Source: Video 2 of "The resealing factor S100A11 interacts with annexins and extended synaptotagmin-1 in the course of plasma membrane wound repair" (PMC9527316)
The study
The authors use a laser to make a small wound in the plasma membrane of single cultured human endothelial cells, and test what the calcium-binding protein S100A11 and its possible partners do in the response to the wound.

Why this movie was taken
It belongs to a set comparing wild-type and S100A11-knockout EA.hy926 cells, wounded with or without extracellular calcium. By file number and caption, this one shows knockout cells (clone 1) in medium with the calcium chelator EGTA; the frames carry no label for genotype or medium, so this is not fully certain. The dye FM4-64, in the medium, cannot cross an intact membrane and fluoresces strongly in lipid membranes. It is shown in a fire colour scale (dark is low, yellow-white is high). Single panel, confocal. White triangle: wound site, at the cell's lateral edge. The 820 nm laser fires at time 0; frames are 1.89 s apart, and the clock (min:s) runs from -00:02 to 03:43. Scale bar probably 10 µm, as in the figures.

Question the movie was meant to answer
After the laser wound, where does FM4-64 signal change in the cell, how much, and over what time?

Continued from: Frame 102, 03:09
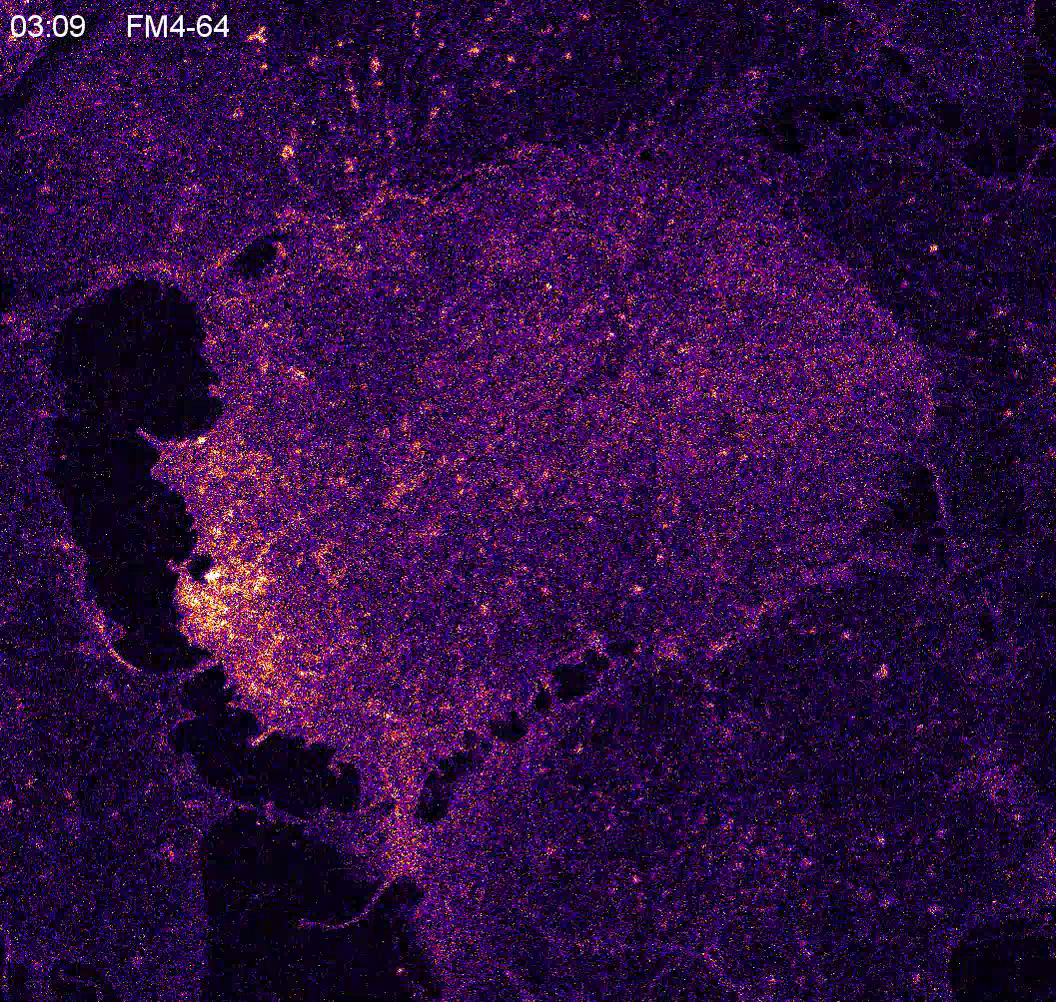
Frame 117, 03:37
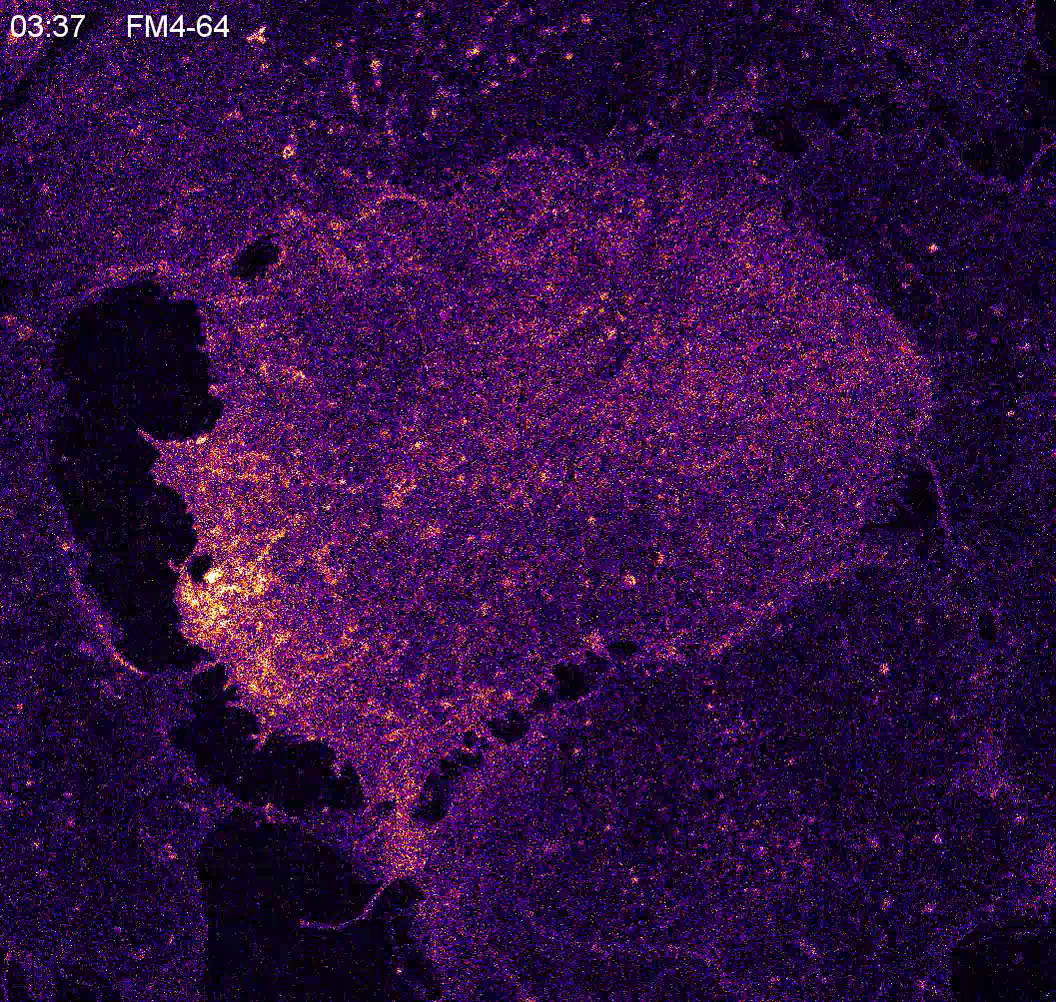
FM4-64 is still rising across the wounded cell. The interior and the far side have gained a little more in this half-minute, at much the same rate as in the previous one, so membrane loading has not reached a plateau almost four minutes after injury. The hole and bright rim spot persist, and the membranes next to them keep their high level.

The internal membranes carrying the dye now show some structure. Stained strands and a loose mesh extend inward from the wound zone and stay in place through the interval, so they are real structures. They could be peripheral ER that has captured dye, although membrane folds or tubules would look similar. Fine streaks also run through the far half of the cell, perhaps membrane aligned along the cytoskeleton. No stained nuclear envelope appears at this focal level.

The thin dark line beside the upper neighbour becomes less distinct and the small gaps along the borders show no trend, so the contacts are holding while the cell continues to leak.

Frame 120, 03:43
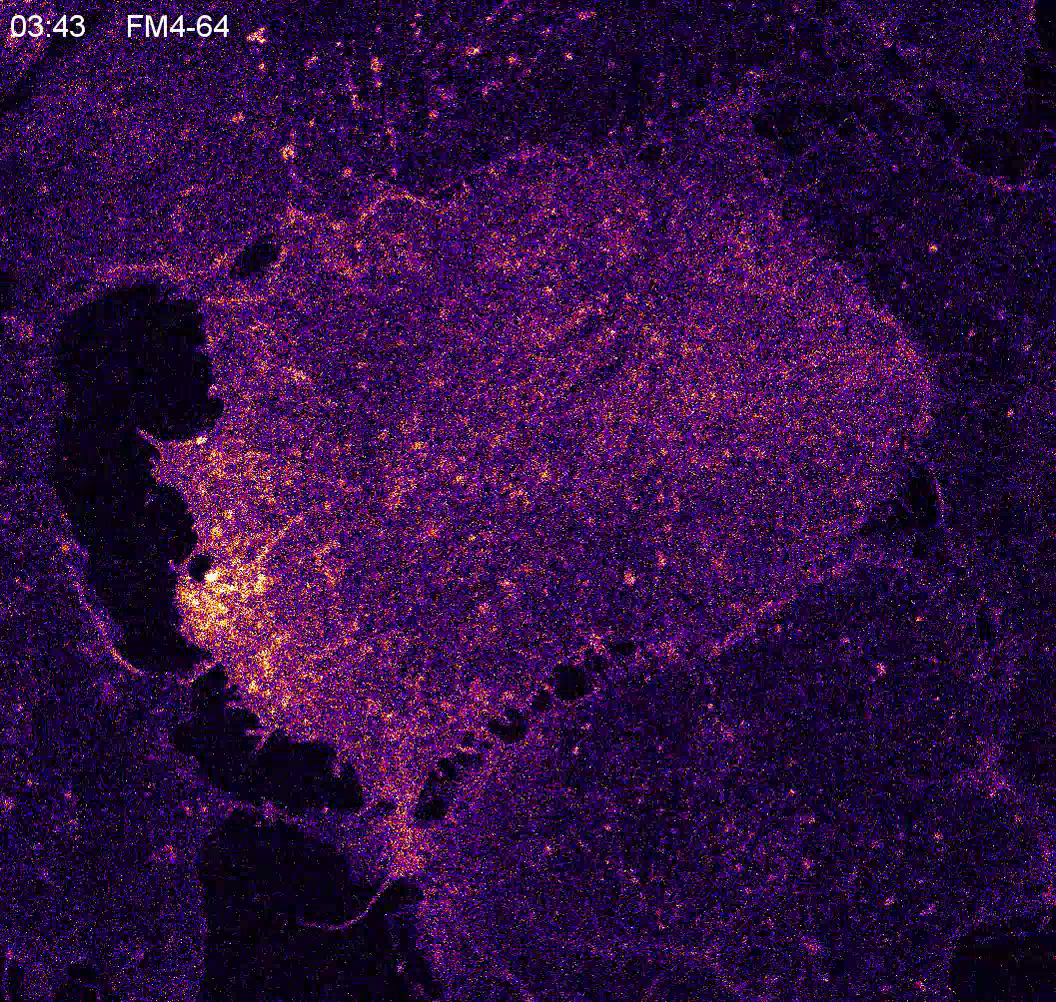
The wounded cell does not measurably change in these last six seconds; at its slow rate of loading, no change would be expected over so short a time. Membranes beside the wound keep their FM4-64 level, the hole and its rim spot remain, and stained strands still point inward from the wound zone.

Over the whole recording, dye entered fast for roughly ten seconds beside the wound, then spread inward as a slow front that crossed the cell in about 100 s, and afterwards the whole interior kept brightening. It ends at about 1.7 times its starting level and more than twice the level of its neighbours, which gained nothing. The cell therefore did not visibly limit dye gain, close the hole or shed damaged membrane. This is what a persistent small leak would give, and it fits repair that fails without calcium influx. Loss of S100A11 could add to the defect, but this cell alone cannot show it.

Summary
An intact plasma membrane keeps FM4-64 in the outer leaflet; a hole lets it reach internal membranes, where it fluoresces strongly. Before the pulse (-00:02) the target cell stains about as weakly as most neighbours. By 1 s a hole about 2 µm wide opens at its free edge, with an intensely stained rim spot. Staining beside it about doubles, climbing steeply until about 9 s and creeping up afterwards. By 00:18 to 00:47 it extends more than 10 µm along the edge.

From about 15 s a fainter rise moves inward at roughly 0.5 µm per second and reaches the far side, 50 to 60 µm away, by about 100 s. The whole interior then keeps brightening to the end, stopping sharply at the cell's borders. Because the wound zone does not dim while the interior fills, continuing entry is more likely than redistribution of trapped dye. The hole and rim spot persist, without visible closure or shedding. The cell most probably did not reseal.

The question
Mostly answered. Where: FM4-64 rises first and most strongly around the wound and along the injured edge, then weakly across the whole cell. Neighbours do not gain signal; some dim. How much: the wound zone ends at about 2.5 times its starting level and the interior at about 1.7 times, on an uncalibrated display scale. When: steep for about 9 s at the wound; a front crossing the cell until about 100 s; then a steady interior rise until 03:43 with no plateau.

The companion movies, identified by their captions and one cell each, help separate causes. The wild-type cell in calcium gains signal only in a small spot at the wound, and its interior stays flat. The wild-type cell in EGTA shows nearly the same slow front and final interior rise (about 1.7 times) as this one. Missing calcium is therefore enough to explain this movie, and it reveals no extra effect of losing S100A11. The knockout in calcium stains far more (about 3.4 times), so the repair defect of the knockout has to be judged there.

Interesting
1. The slow front lags the wound-edge rise. Dye may pass along continuous ER, or bind and unbind from successive membranes while a small leak continues. I am confident of the front and of the rise relative to neighbours, not of the route. An ER marker, and a second impermeant dye added at 2 min, would test whether the hole stays open.

2. The knockout cell in EGTA stains less than the knockout cell in calcium, although neither seems to seal. More dye need not mean a larger hole: in related endothelial work, calcium entering through an unsealed wound is thought to let annexins cluster internal membranes, which then take up much dye, whereas calcium-free cells cannot do this (PMC10161044). This is a guess for these cells; annexin imaging with a non-membrane dye would test it.

3. The dark hole and bright rim spot stay fixed for over three minutes. They could be an open wound with collapsed membrane, or a membrane-lined gap. The persistence is certain, the structure is not. Z-stacks with a cortical actin marker, then electron microscopy, would help.

4. The wounded cell's edge along the gap below the wound becomes finely serrated from about 01:43, clearly by 02:40, with little net retraction. The wild-type cell in EGTA also grows spiky margins, so S100A11 loss is not needed. The thin curved process near the lower tip was present from the start and only becomes more strongly stained. Actin imaging, with unwounded cells in EGTA, would separate a wound effect from a medium effect.

